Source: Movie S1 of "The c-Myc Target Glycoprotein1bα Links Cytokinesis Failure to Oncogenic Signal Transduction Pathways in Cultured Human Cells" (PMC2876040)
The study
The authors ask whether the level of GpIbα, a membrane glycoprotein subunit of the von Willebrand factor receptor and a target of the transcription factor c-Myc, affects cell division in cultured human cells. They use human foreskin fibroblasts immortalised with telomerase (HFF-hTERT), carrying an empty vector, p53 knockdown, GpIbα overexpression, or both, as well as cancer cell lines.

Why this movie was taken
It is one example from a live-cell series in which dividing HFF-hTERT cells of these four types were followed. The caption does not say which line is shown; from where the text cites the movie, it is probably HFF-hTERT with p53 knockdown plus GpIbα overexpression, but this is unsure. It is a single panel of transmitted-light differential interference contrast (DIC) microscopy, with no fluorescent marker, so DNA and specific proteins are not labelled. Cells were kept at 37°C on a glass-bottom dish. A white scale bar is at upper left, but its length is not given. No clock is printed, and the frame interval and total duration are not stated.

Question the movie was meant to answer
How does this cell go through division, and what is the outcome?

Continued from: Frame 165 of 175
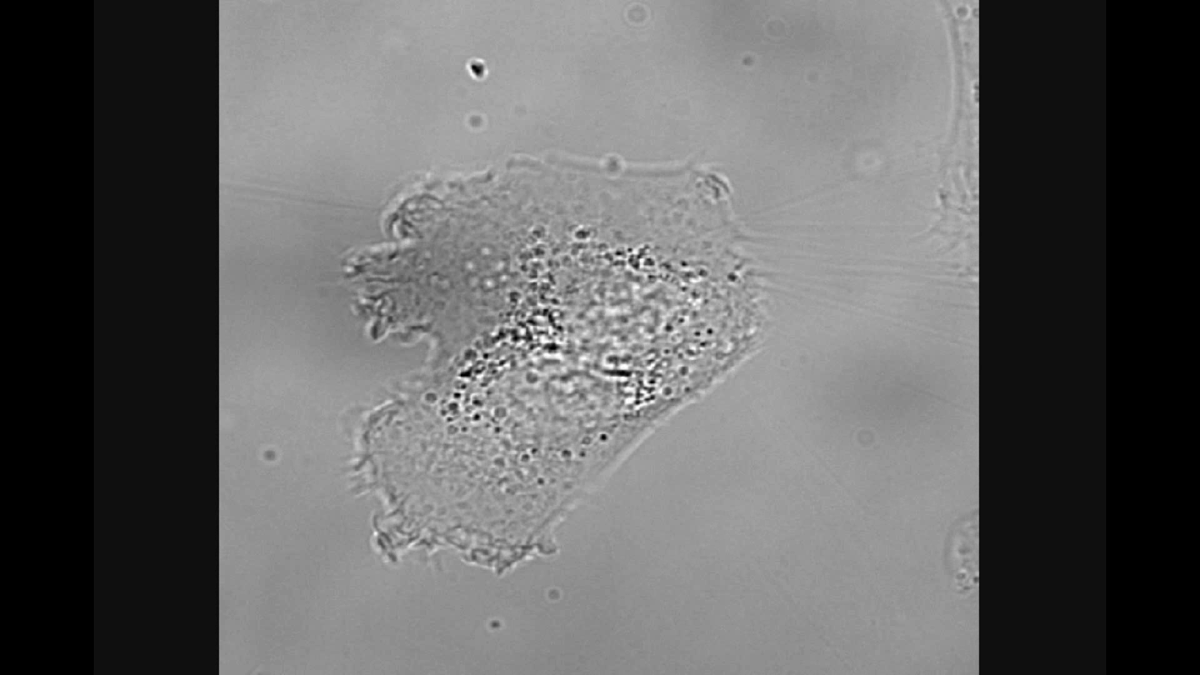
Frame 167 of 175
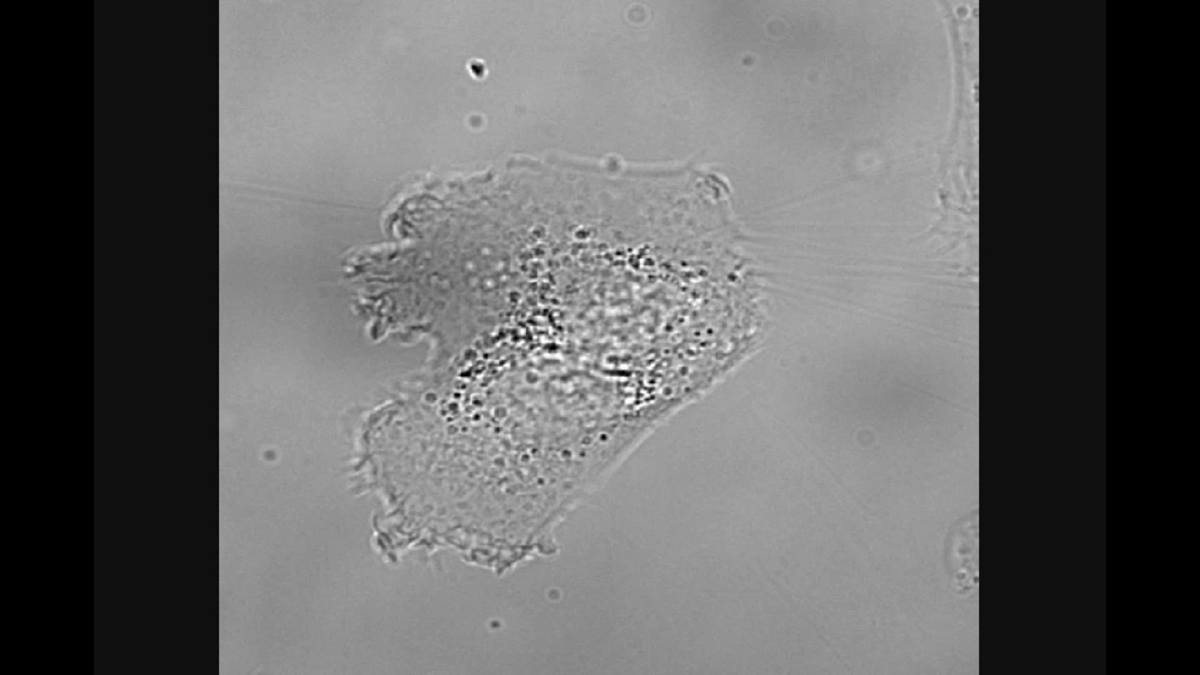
The cell shows no change over this interval: the two granule-poor ovals lie side by side in one flat outline, with no new furrow. Even the ruffle folds and individual granules, which normally shift constantly in a living fibroblast, keep the same positions, because this is one held image. The stillness therefore cannot be read as the cortex becoming quiet or the adhesions becoming stable.

The interval adds no new evidence for or against shared cytoplasm. The reading stays as before: the furrow ingressed, then probably regressed, and the likely outcome is a single binucleate, tetraploid cell, with two daughters lying edge to edge as the main alternative. DIC alone cannot settle it, and one example cannot show whether GpIbα caused the failure.

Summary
A dividing fibroblast rounds up, splits its cytoplasm with an actomyosin ring, then normally keeps the daughters apart by respreading and abscission. The movie is 15 separate images, each held for about 12 frames, so it gives an order of states but no speeds or pauses. This cell began rounded and tethered by retraction fibres (frame 1). By frame 25 it was two near-equal bodies touching along a short, cleft face, so early cleavage worked. The daughters did not stay apart: they blebbed strongly and drew together (frame 36), collapsed into one mass (frame 51) and became a nearly round body (frame 60). Probably cortical contraction pushed cytoplasm back through an open bridge, but no bridge was resolved.

The cortex calmed by frame 71. A single lamella then advanced (frame 95) and the mass flattened together (frame 118), as expected when Rac-driven actin assembly replaces mitotic contractility. Two granule-poor ovals, possibly nuclei, began to show by frame 118 and persisted to the end. Spread area grew by about a quarter between frames 118 and 141, then only a few percent to frame 165, while ruffles turned over.

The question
The movie answers this partly. The cell started cytokinesis, cleaved far (frame 25), then probably regressed its furrow (frames 36–60) and respread as one body (frames 95–165). The likely outcome is a single binucleate, tetraploid cell. The best evidence is the sequence: collapse to a nearly round outline, one lamella, then no separation to the end. In Movie S2, the authors' successful division, the daughters instead respread directly after furrowing and later part. The two ovals and the line between them are weaker evidence, because the true daughters in Movie S2 look similar while flat and touching. Without DNA or membrane labels, neither two nuclei nor complete fusion is proven. One cell of uncertain genotype, compared with one other cell also of unknown genotype to us, cannot show that GpIbα or p53 loss caused the failure.

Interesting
1. Strong blebbing and apparent lifting of one daughter came with the daughters' return toward each other, before full collapse (frames 36–51). Movie S2 shows no such collapse. Unbalanced polar contractility or weak membrane–cortex anchoring may have driven regression, as when loss of CLIC1 and CLIC4 gives excess polar blebs and late furrow regression (PMC6933522), though blebbing could be a consequence. Confidence: moderate for the sequence, low for cause. Test: image myosin II, anillin and a membrane marker, and lower contractility after furrowing.

2. The reunited cell respread with two lamellae separated by a notch, roughly one beside each oval (frames 118–165). Two inherited centrosome and microtubule sets might each guide a front; two unfused daughters, old attachments or chance could also explain it. Confidence: low. Test: label centrosomes, microtubules, membrane and Rac activity in many such cells.

3. A granule row between the ovals became a dark line (frame 141), then shortened and broke up, with granules gathered at its ends (frame 165). It could be organelles squeezed between nuclei, a remnant of furrow membrane, or a boundary between daughters. Confidence: moderate that it changed, low on identity, since focus may contribute. Test: confocal membrane and DNA imaging, with dye transfer across the line.

